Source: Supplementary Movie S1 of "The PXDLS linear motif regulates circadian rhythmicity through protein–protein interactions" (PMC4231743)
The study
The authors ask whether the short linear motif PXDLS, found in various transcription regulators, has any role in circadian rhythms. They express a peptide with three PXDLS variants in tandem (PXDLS*3), or a control with all three mutated to ASASA, in cultured cells.

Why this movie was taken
To follow clocks in single cells rather than whole populations. NIH3T3 mouse fibroblasts stably carrying the circadian Venus-Rev reporter (Rev-VNP, yellow fluorescent protein; apparently the grey signal here) were transfected with a Cherry vector (apparently red) plus PXDLS*3 or mutant PXDLS*3. Cherry marks transfected cells; unmarked neighbours serve as comparison. Cells were synchronised with dexamethasone and imaged for 72 h, one image per hour. To limit toxicity, Cherry was acquired only at the beginning and end. No clock, scale bar or label is visible in the two frames seen; which peptide is shown, and whether both frames are the same field, is unsure.

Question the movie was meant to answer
How does reporter fluorescence change over time in individual Cherry-positive cells and in their Cherry-negative neighbours?

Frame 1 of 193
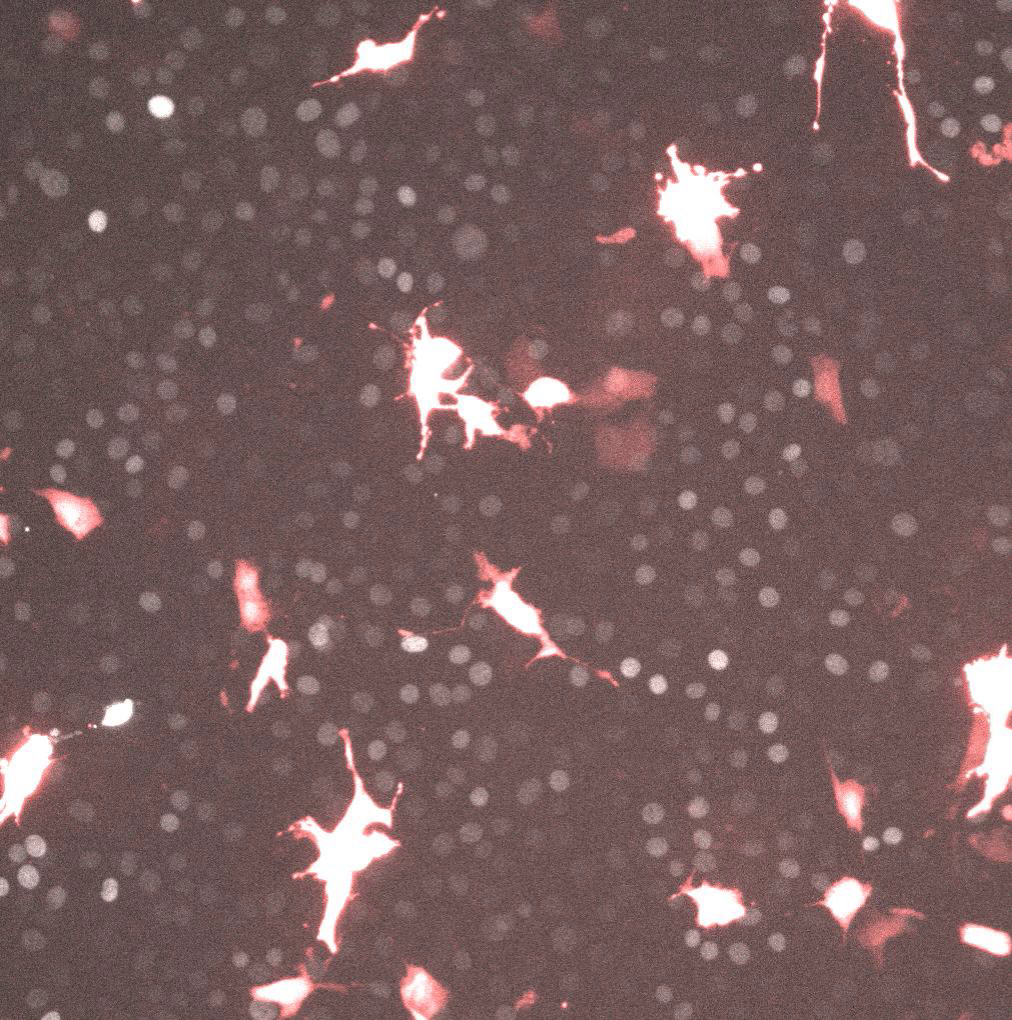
These NIH3T3 fibroblasts each run their own circadian clock: CLOCK and BMAL1 switch on E-box genes, including *Rev-erbα*, and the PER and CRY proteins made in turn shut CLOCK–BMAL1 down about once a day. The reporter puts Venus under *Rev-erbα* control. As built in earlier work, it carries a nuclear localisation signal and a destabilising PEST sequence, so nuclear brightness follows recent transcription with some lag. Dexamethasone, acting through the glucocorticoid receptor and *Per1* induction, aligns the clocks. PXDLS is best known as a docking motif for CtBP corepressors, so an excess of the peptide could compete with clock regulators that use it. The test is whether Cherry-marked cells cycle differently from their neighbours.

At this starting point the layer is dense, and Venus is confined to oval nuclei that range from barely detectable to very bright. That spread could reflect phase, reporter expression or focus, and one frame cannot separate them. A minority of cells took up plasmid. Cherry fills their bodies and processes at widely varying levels, so peptide dose probably varies too. Some have spiky, beaded extensions, possibly from transfection stress. In the strongest expressers the saturated Cherry hides the nucleus, so their Venus level cannot yet be judged.

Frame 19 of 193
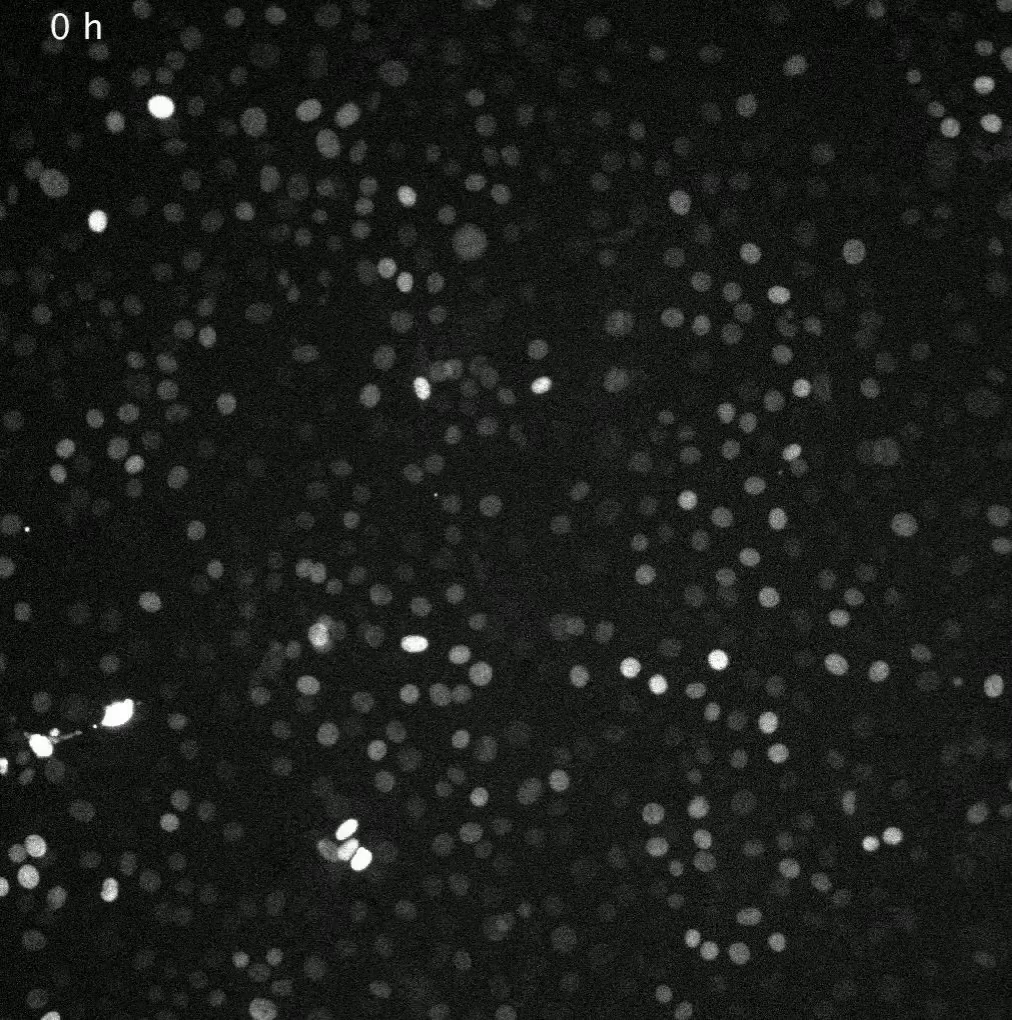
No circadian time has passed: the clock reads 0 h, and the unmarked nuclei keep their positions and relative brightness. This is the same field with Cherry left out, so the Venus-only view now exposes the nuclei that Cherry had hidden.

Those transfected cells start from very different reporter levels. Intense Venus nuclei lie within the large branched Cherry cell or cell cluster in the lower left and in the central cluster, whereas several other strong Cherry cells, including the spindle-shaped one below centre, show little or no Venus. Because saturated Cherry bodies stay dark in this channel, Cherry bleed-through cannot explain the bright nuclei. The exception to purely nuclear signal is a pair of bright bodies joined by a beaded process at the lower-left edge: Venus has probably leaked from damaged nuclei there, or the cells autofluoresce. The inner body lies in a strong Cherry cell; the outer one shows no clear Cherry around it.

Cherry level alone does not predict reporter level. Clonal reporter expression, clock phase or transfection stress could each contribute, so each nucleus must be compared with its own later rise and fall.

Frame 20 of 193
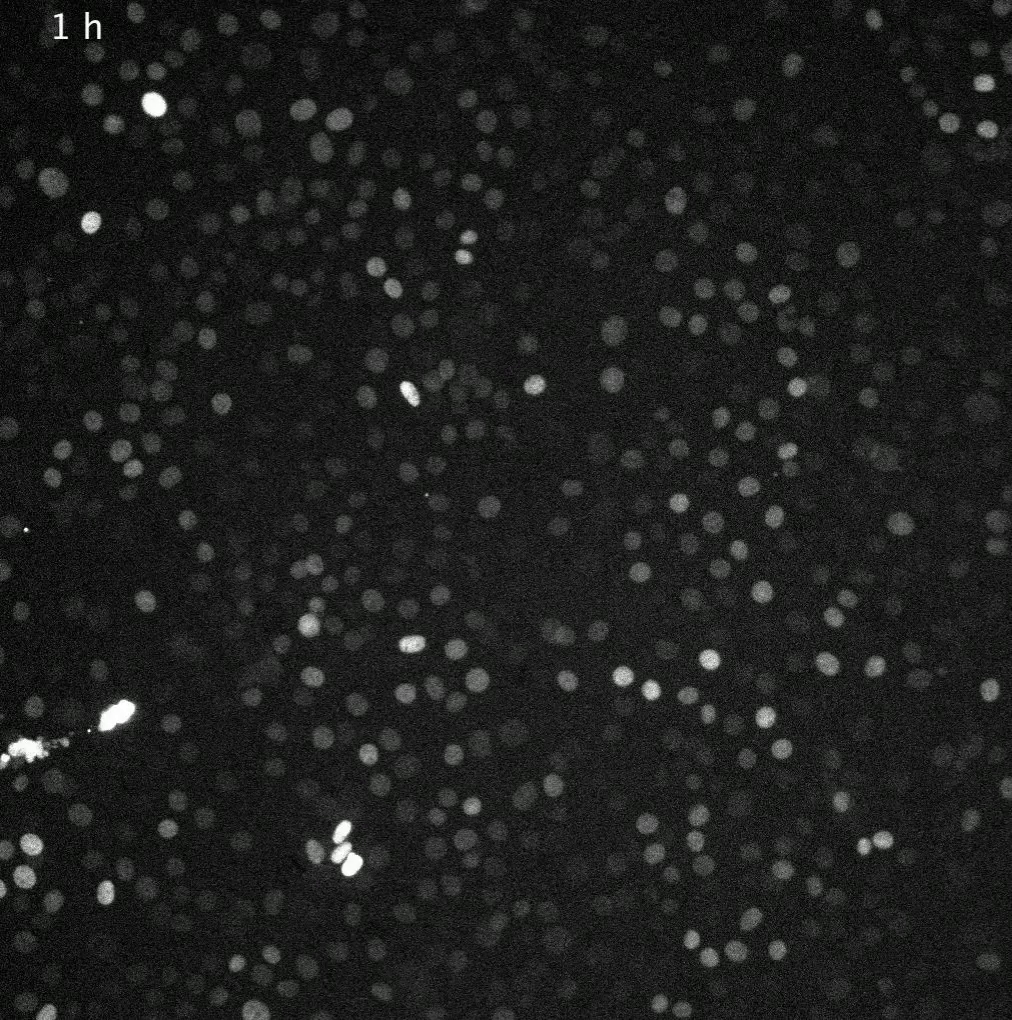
One hour is too little of a roughly 24-h cycle to show a rhythm, and most nuclei keep their relative Venus levels; some look slightly dimmer, which could be early decline or focus. The clear events are a division and what looks like cell damage.

Above centre, one large, diffuse round signal has given way to two small, brighter nuclei. This fits mitosis: Venus probably spread through the rounded cell once the nuclear envelope broke down, then was reimported into the daughters. Their brightening therefore reflects concentration, not necessarily *Rev-erbα* transcription.

At the lower-left edge, the bright body inside the strong Cherry cell has become a lobed, fragmented mass beside its beaded process, suggesting blebbing and probably apoptosis, perhaps from transfection stress. Its outer partner is still one compact, elongated body. Signal here extends beyond nuclei while other saturated Cherry bodies stay dark, so leaked Venus or autofluorescence is likelier than bleed-through, and neither body is a usable clock readout.

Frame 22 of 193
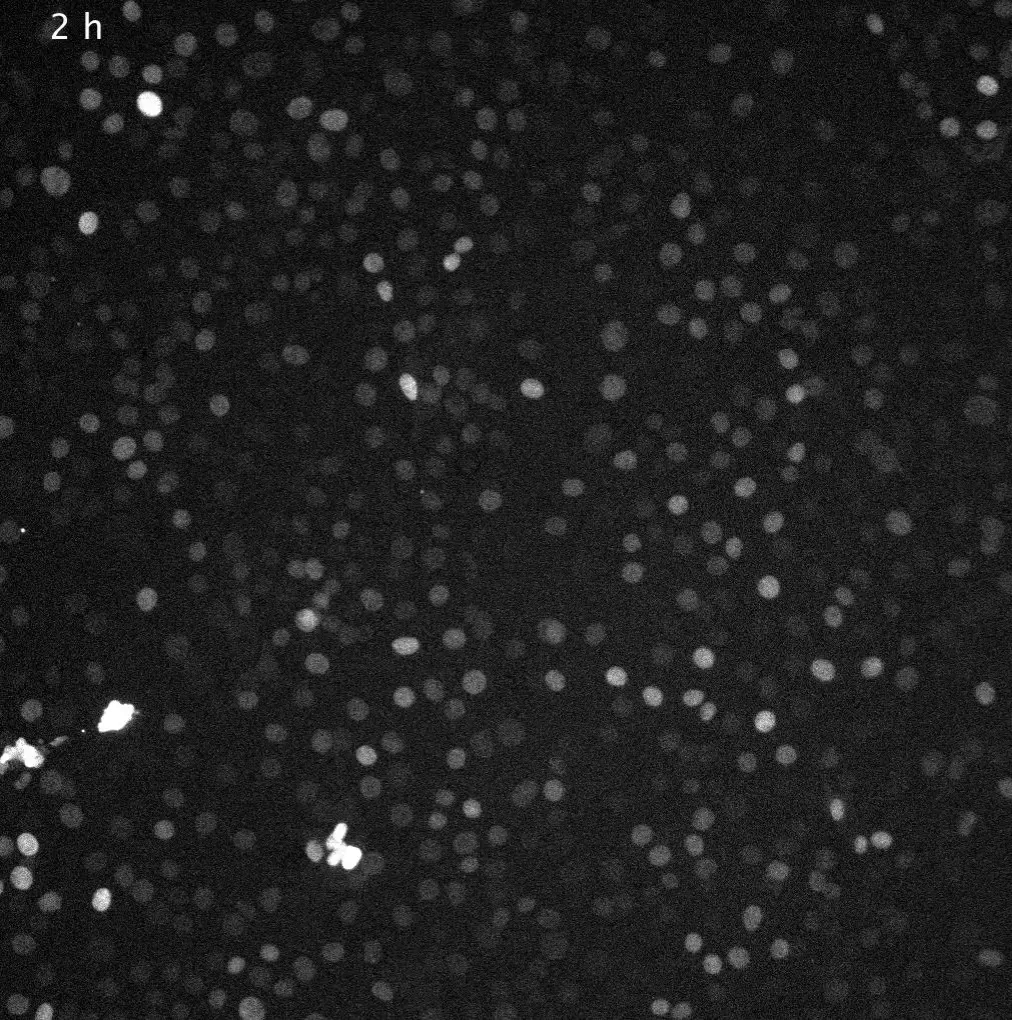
The clocks have moved too little for a rhythm to show: most nuclei keep their rank in Venus level. Slight dimming in some is within the range of focus and measurement noise. The daughter nuclei above centre remain a compact pair after small movements, consistent with a completed division. Fibroblasts elsewhere also shift a little, so each trace must follow a moving nucleus.

The stressed cells in the lower-left cluster keep remodelling. The upper body has gone from elongated to broad and angular with short spikes, while its neighbour is still lobed and irregular but has not broken up further. Its outline suggests signal filling a cell body, through leaked Venus or autofluorescence. Continued shape change without clear disintegration leaves apoptosis uncertain; contraction and blebbing of a living, damaged cell is also possible.

In the bright group below centre, three nuclei that were distinct now run together into a saturated, lobed patch. Crowding, brightening or leakage into cytoplasm could each explain this, so it cannot be read as *Rev-erbα* induction.

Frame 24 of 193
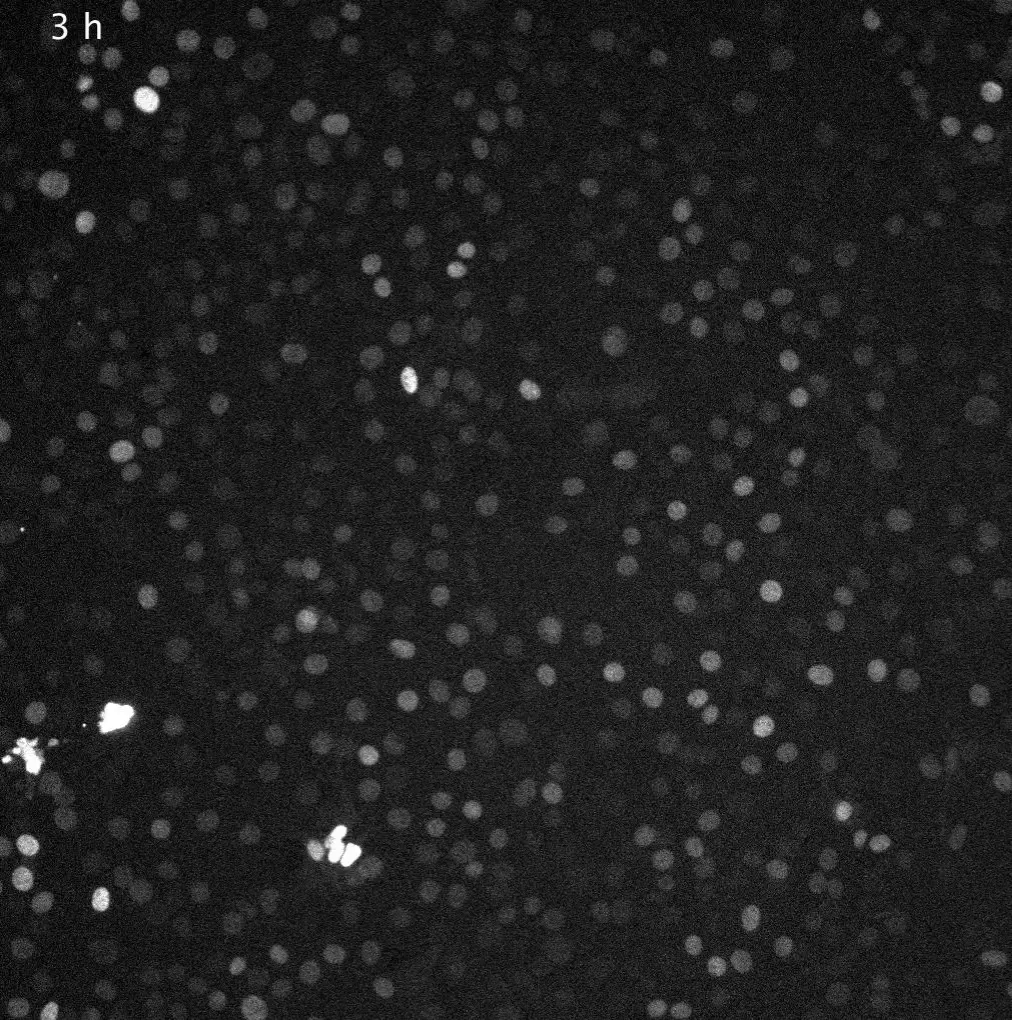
The clearest change is a cell probably entering mitosis. Right of the bright oval nucleus near the centre, a large, well-defined Venus nucleus has vanished, leaving a faint signal spread along an elongated area. This fits nuclear envelope breakdown: nuclear Venus spills into the much larger cytoplasm and is diluted, before the cell has fully rounded up. The sudden loss is therefore not a clock-driven fall in *Rev-erbα* transcription. The nucleus lay in a weakly Cherry-marked cell, so nuclear rupture in a stressed cell is a real alternative; two reforming daughter nuclei would settle it.

Near the upper left, one nucleus seems to have been replaced by two smaller, closely spaced ones, probably another division completed within the hour. The dexamethasone-treated layer is thus still proliferating, and division adds abrupt steps to individual traces.

The bright group below centre again resolves into separate nuclei, so its earlier merging was probably crowding rather than leakage. The damaged lower-left cells still change shape. Across the layer, Venus has begun to slip, with total signal above background about 13% below the start. That is small, but it fits clocks leaving a phase of high *Rev-erbα* transcription.

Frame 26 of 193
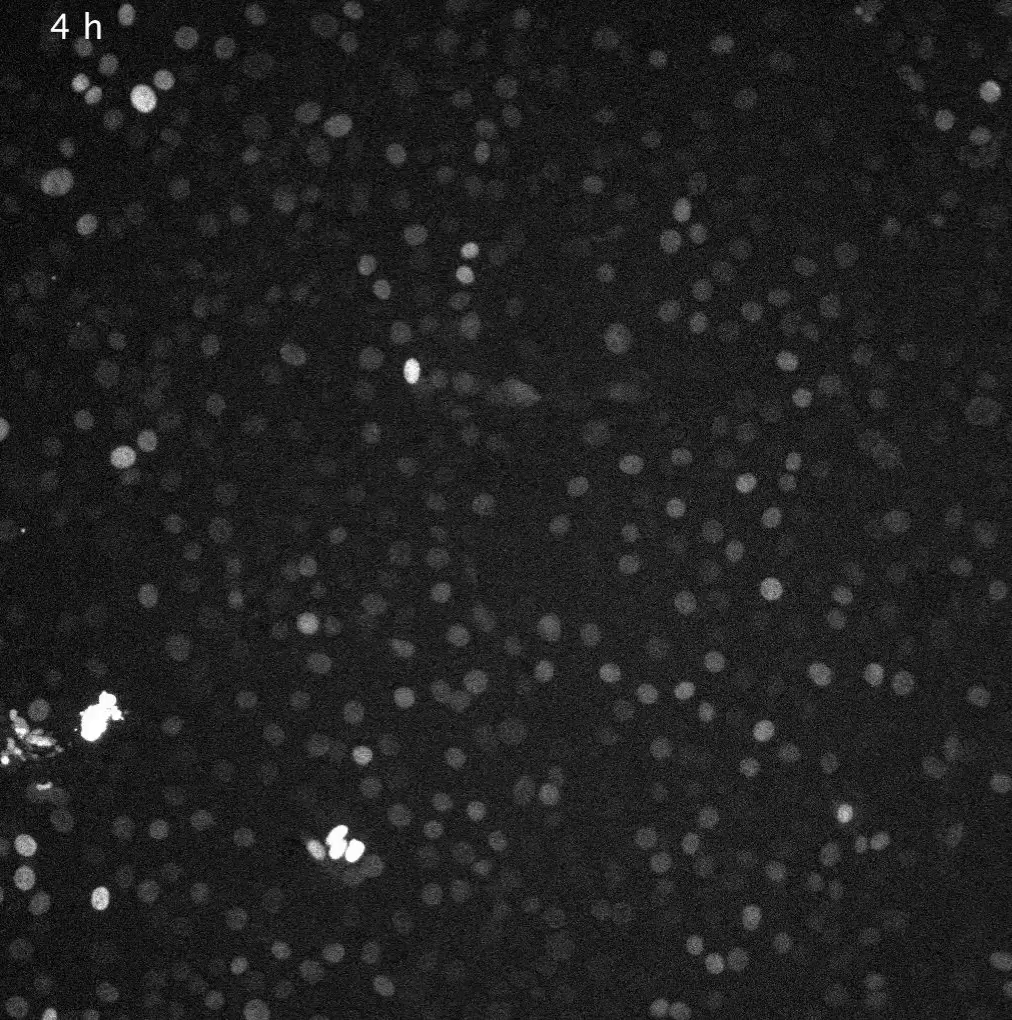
A second cell near the centre has lost its nuclear boundary. The bright oval nucleus beside last hour's diffuse cell is gone, replaced by dimmer Venus filling a spindle-shaped cell body, as expected if the nuclear envelope broke down before rounding. Its neighbour's faint signal now covers a shorter area, perhaps because that cell is rounding. Neither has formed visible daughters. Both nuclei lay in Cherry-marked cells at the start, the spindle-shaped one strongly so, and two adjacent transfected cells losing nuclear Venus within an hour makes stress-induced nuclear rupture as plausible as mitosis. The upper-left pair persists as two rounder nuclei, which supports a division there.

In the lower-left cluster, the inner cell has broken into many separate pieces, and one bright fragment now lies over a dim nucleus nearby. This strengthens apoptosis again. The larger outer body has pushed out round lobes, consistent with vigorous blebbing.

The layer is dimming together: total Venus is about a fifth below the start, and the typical unmarked nucleus has lost roughly a third. Falling *Rev-erbα* transcription with PEST-driven turnover fits, though bleaching is not yet excluded.

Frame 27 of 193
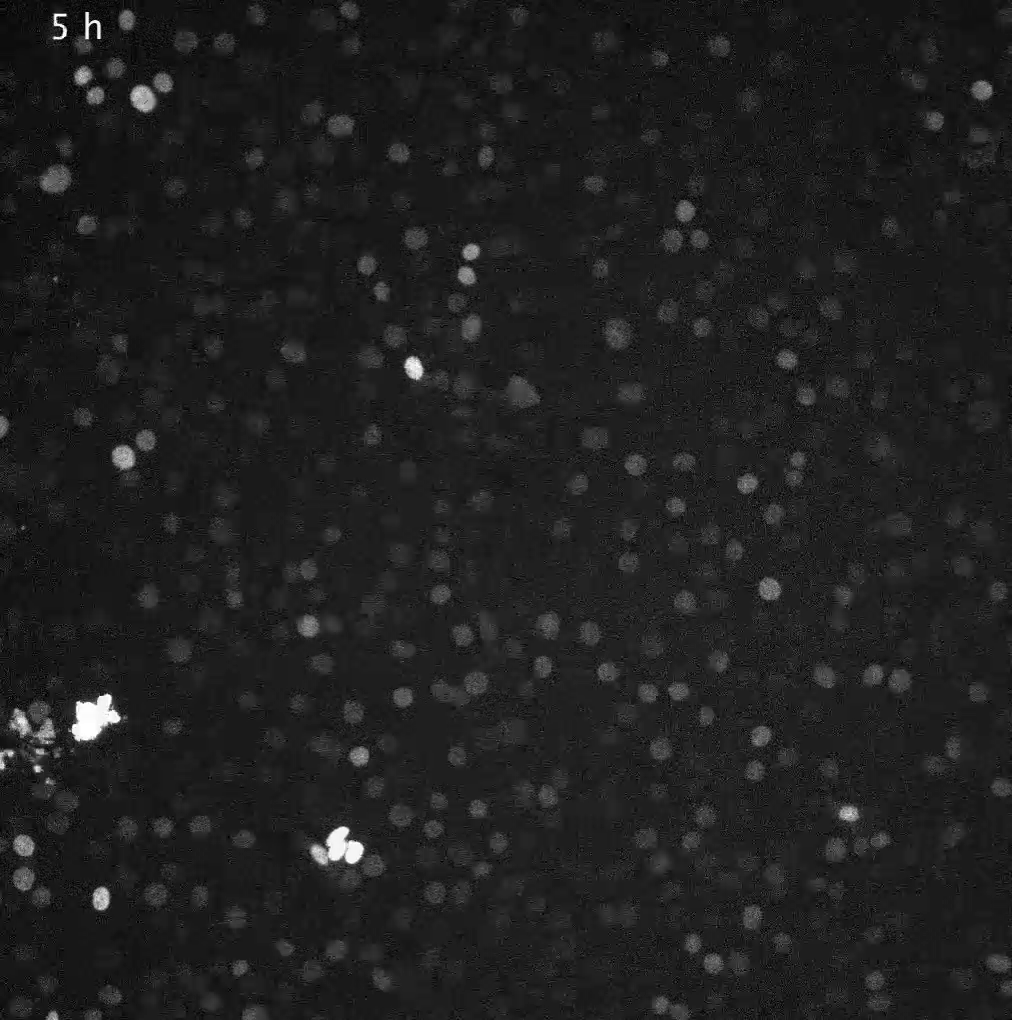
The two diffuse cells near the centre are probably rounding up, by mitosis or stress. The spindle-shaped one has drawn its long tails into a compact, angular body, and its neighbour's smeared Venus has gathered into a small, faint, roughly round patch. Retraction with Venus still dim and diffuse fits cells whose nuclear envelope has broken down, but neither shows paired daughters. The upper-left pair has moved slightly apart, as daughters do when they respread.

In the lower-left cluster, the inner cell's remains have regrouped into clumps around a dim, intact nucleus, with small pieces scattered below. This favours apoptotic debris, perhaps being pushed about or engulfed by neighbours. The outer body has broadened and rearranged its lobes without breaking up, so blebbing continues.

Venus keeps falling across the layer, to about two-thirds of its starting total, and even the brightest upper-left nucleus has dimmed. Compression has smoothed the faintest nuclei here, but the fall was under way before that. Two nuclei go the other way: one at the far left has doubled since 1 h, and one near the centre has climbed from almost nothing. Rising reporter beside falling neighbours argues against bleaching or focus as the sole cause.

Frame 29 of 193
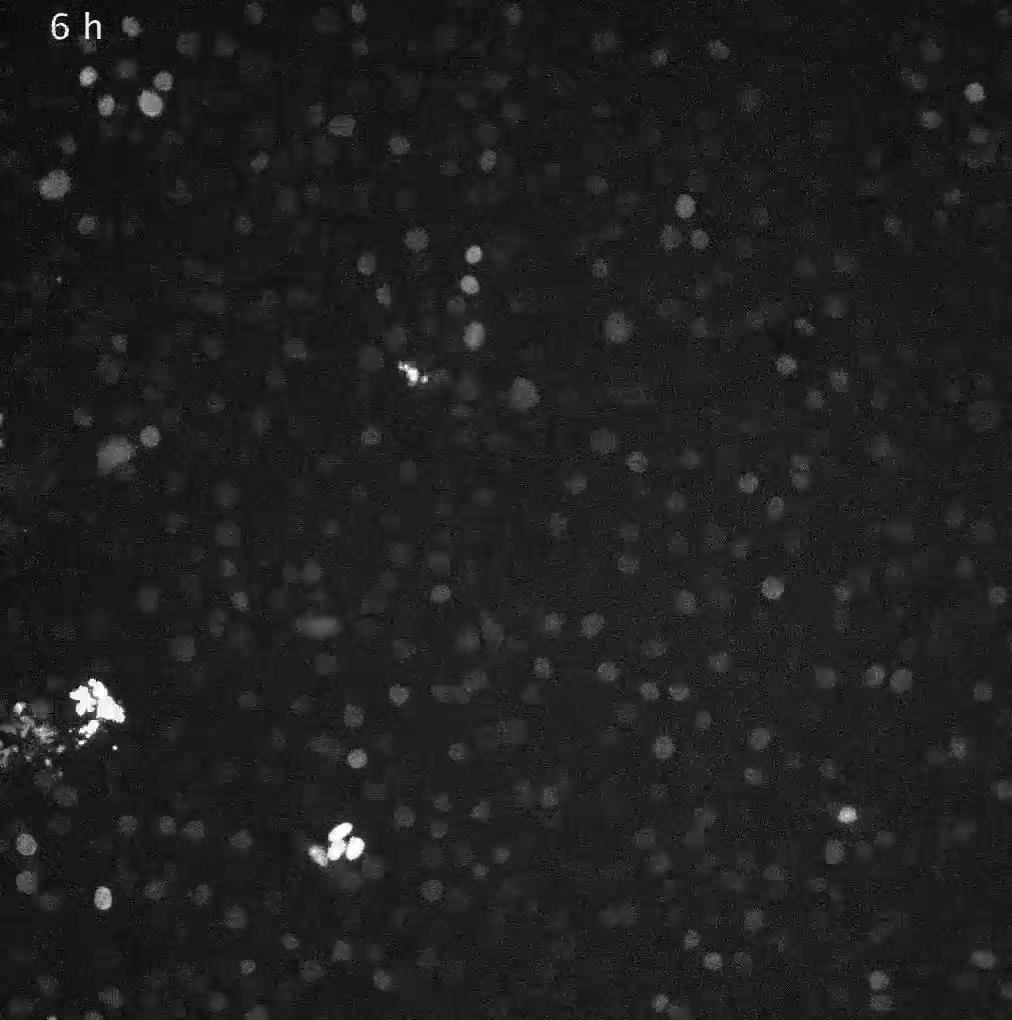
Another cell has probably begun to die. The very bright oval nucleus left of the rounding cells, inside the central Cherry cluster, has collapsed within an hour into a few compact, irregular pieces. Caspase-driven nuclear fragmentation would do this; spilled Venus at mitosis would instead dim and spread. Its brightness reflects condensation or autofluorescence, so its trace stops reporting *Rev-erbα*.

Two other nuclei do show that dilution: one at the far left and one above the bright group have become larger, dimmer, soft-edged patches, fitting envelope breakdown at mitotic entry. The far-left nucleus had been brightening for hours while its neighbours dimmed, so its drop is a dilution step. The former spindle-shaped cell has become rounder, but neither it nor its neighbour shows daughters.

In the lower-left cluster, the outer body's mass has split into separate lobes and shed small fragments, so last hour's blebbing now looks more like apoptosis. Debris around its dead neighbour has spread.

The collective fall is now clear. The typical unmarked nucleus is below half its starting level, as expected if PER-CRY repression has cut *Rev-erbα* transcription and the PEST tag clears older Venus.

